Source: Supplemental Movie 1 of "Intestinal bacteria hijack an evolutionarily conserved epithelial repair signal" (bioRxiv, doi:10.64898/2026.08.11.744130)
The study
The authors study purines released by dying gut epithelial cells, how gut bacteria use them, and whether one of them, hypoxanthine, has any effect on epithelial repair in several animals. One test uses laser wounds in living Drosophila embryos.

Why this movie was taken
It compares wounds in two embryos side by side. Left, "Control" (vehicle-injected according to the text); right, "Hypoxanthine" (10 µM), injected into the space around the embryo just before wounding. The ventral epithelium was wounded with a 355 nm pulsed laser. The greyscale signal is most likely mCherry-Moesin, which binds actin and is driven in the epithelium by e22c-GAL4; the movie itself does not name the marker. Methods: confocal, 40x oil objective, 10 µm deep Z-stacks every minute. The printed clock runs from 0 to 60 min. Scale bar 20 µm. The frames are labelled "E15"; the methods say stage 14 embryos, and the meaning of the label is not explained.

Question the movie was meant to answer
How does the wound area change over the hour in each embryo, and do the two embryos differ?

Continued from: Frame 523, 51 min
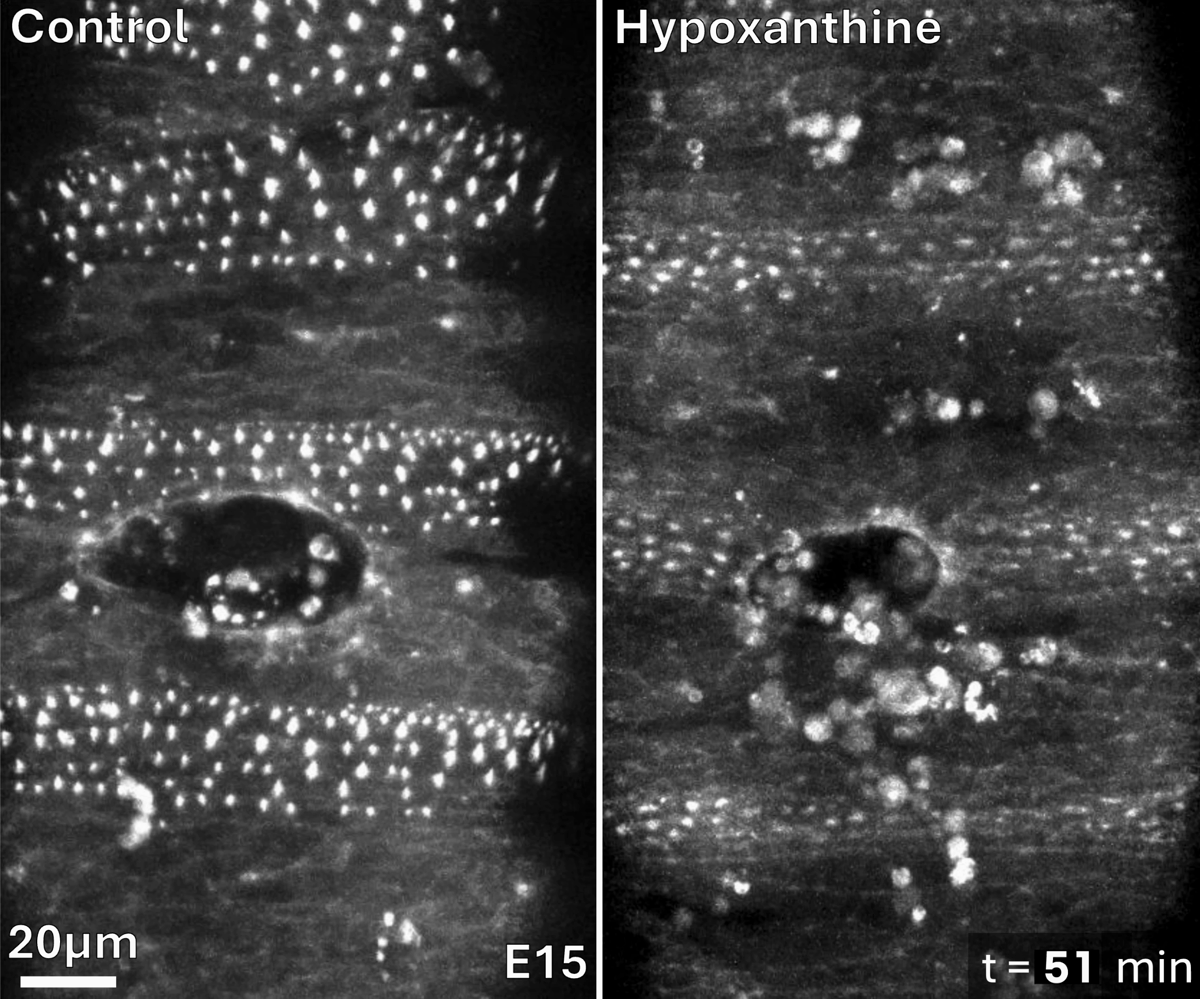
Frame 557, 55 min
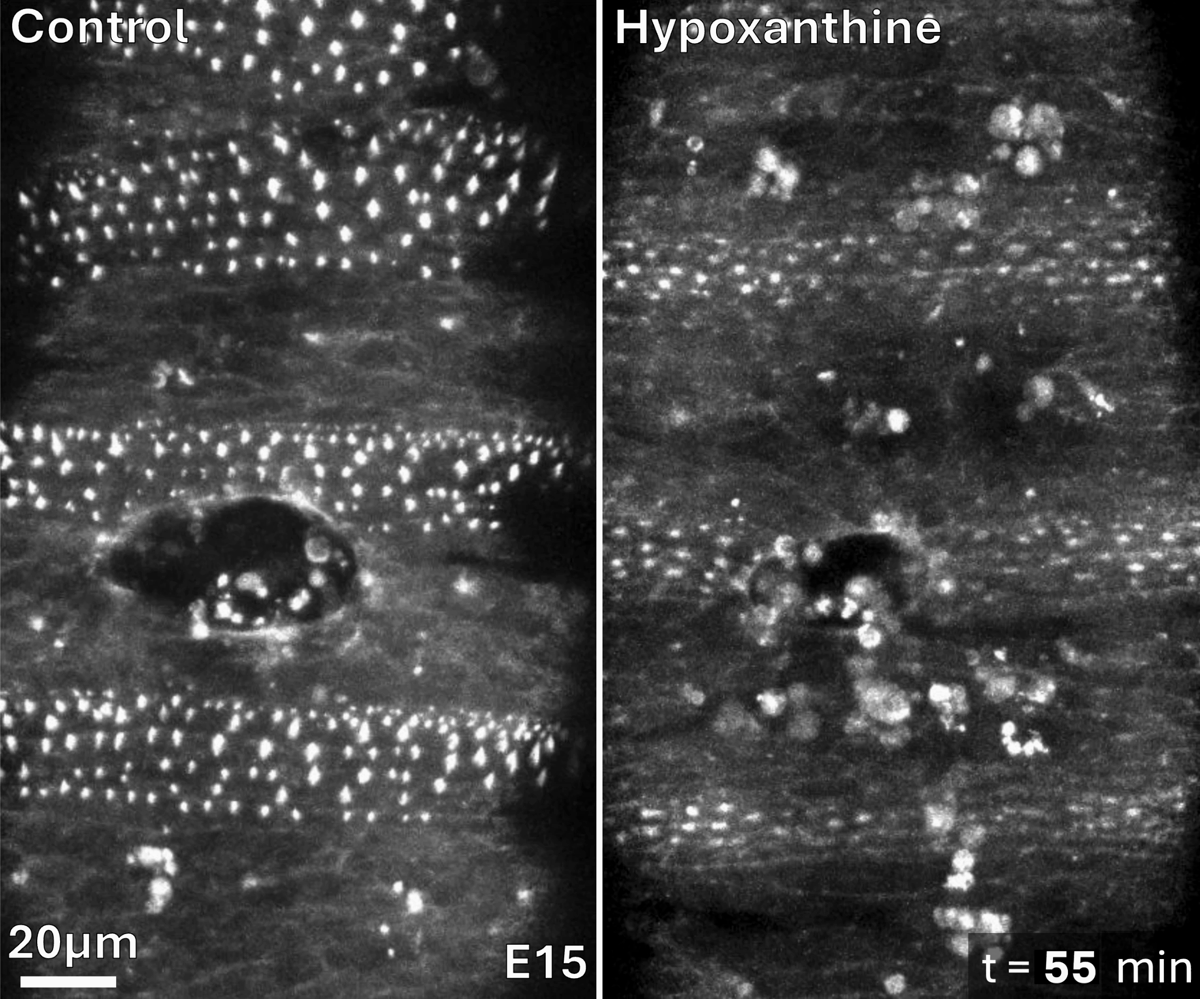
Both epidermal sheets are still drawing in from one corner, and the control now shortens almost as much as the hypoxanthine embryo. The hypoxanthine wound shrinks from about 40 by 20 to 34 by 18-19 µm. Its leading corner advances over the site of a dim rounded cell, which fades from view, probably covered by the sheet or lost from the focal depth. Actin stays thick and spiky there. The control goes from about 58 to 53 µm long, with its width unchanged. Its tapered tip becomes blunter while nearby denticle precursors barely shift, so edges may have met there, but no seam is visible in either embryo.

The probable hemocytes mostly disperse. Behind the hypoxanthine wound, the dense cluster loosens into a row across the body: the multi-vesicle cell backs off about 13 µm and another retreats 12 µm, although a few vesicle-filled cells enter the opening. In the control, the rear chain withdraws about 14 µm. Attraction may be waning, or contact repulsion spreading the cells.

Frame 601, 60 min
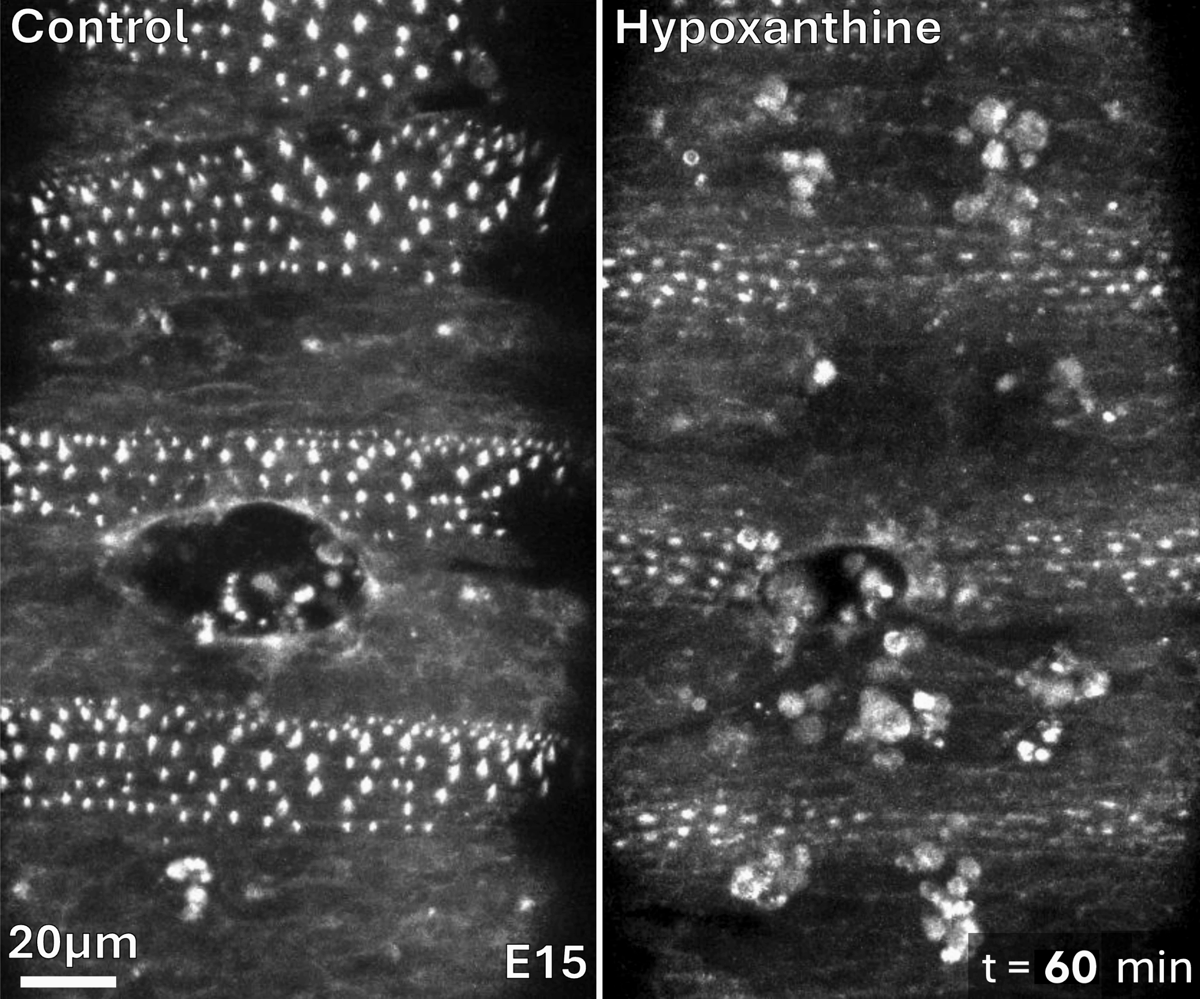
The hypoxanthine embryo's epidermis keeps closing, while the control gains only at its tapered corner. The hypoxanthine wound shrinks from about 34 by 18-19 to 29 by 16 µm, now with both corners moving in, and its smaller rim curves around the vesicle-filled cells still inside. Cable tension around the whole edge would do this. The control's tip fills in by a few micrometres with faint marker, perhaps thin cell edges spreading over the gap, leaving about 48-52 µm of length depending on whether that dim tail is counted. Its width stays near 28 µm despite an actin-lined rim.

Probable hemocytes come and go. A large cluster behind the hypoxanthine wound enters view and advances roughly 16 µm, while a bright cell in front travels about 18 µm, about 10 µm of it directly away. Two at the front rim slip 7-9 µm sideways.

At one hour, neither wound is closed. Judged by length times width, the hypoxanthine wound has lost about 87% of its peak size and the control about half. The movie therefore shows faster closure in the hypoxanthine embryo, but in one pair that probably differs in age and wound site, so it cannot establish the cause.

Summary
The ventral epidermis is a tensed sheet that springs open when cells are destroyed, then is drawn shut by its edge cells. The 1 min picture repeats 0 min. By 2 min both targets' flanks had recoiled 8-11 µm apart, and dark holes appeared at 3 min. Gaping continued until about 7-10 min, peaking near 78 by 37 µm (control) and 82 by 45 µm (hypoxanthine). From about 10 min actin-rich rims formed, probably contractile cables, but the holes shrank little until 18-21 min. The hypoxanthine embryo's epidermis then drew in steadily, led by one corner, to 29 by 16 µm at 60 min. The control moved in smaller steps to about 48-52 by 28 µm. Cable contraction fits the smooth, shrinking rims. Spikes at the edges may be protrusions, but no fused seam was seen, so zipping is not established. Both sheets also drifted by 10-20 µm as a whole, which moves the holes without closing them. Vesicle-filled cells, probably hemocytes carrying engulfed debris, moved much faster than the sheets. They converged from about 7 min and later both arrived and left. Neither wound had closed.

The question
The movie answers partly. Both wounds enlarge and then shrink, and the two embryos clearly differ. Treating each wound as an ellipse, the hypoxanthine wound is the larger until about 30 min, reaches half its peak near 34 min, and has lost about 87% by 60 min. The control reaches half its peak only at about 60 min. From 21 min the areas fall by roughly 50 and 22 µm² per minute. Hemocytes blur the rear margins, but not enough to reverse this. Whether hypoxanthine causes the difference is not answered. This is one pair, and the 0 min frames show well-formed denticle precursors only in the control. In other embryos these are loose blobs at stage 14 and sharply defined at stage 15 [PMC4890672], so the hypoxanthine embryo is probably younger. It was also wounded at a groove and developing belt.

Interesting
1. The hypoxanthine embryo's denticle precursors sharpen from scattered puncta (0 min) into rows (40-60 min) while it heals; distinct spots in one belt rise from about 7 to over 20. Patterning probably continues despite injury, and younger epidermis may close faster. I am fairly confident of the rows, less so of the age difference, since focus could contribute. Test by wounding age-matched embryos at the same segmental position, with and without hypoxanthine.

2. With tissue drift removed, one corner supplies about three quarters of the shortening in the hypoxanthine wound. In the control the corner on the opposite side of the body leads, more modestly. Local cable tension, protrusions or neighbouring tissue stiffness could set the leading corner. The asymmetry is clear in the hypoxanthine embryo, less so in the control because its body probably rolls; the cause is unknown. Test with myosin and junction markers, and by cutting the rim at each corner.

3. Hemocytes leave while the wounds are open, sometimes reversing near neighbours. This could reflect contact repulsion, known in fly hemocytes [PMC4398973], or fading attraction. Departure is clear, but identity is only probable. Test with a hemocyte-specific label and tracking, and ablate hemocytes to learn whether closure depends on them.

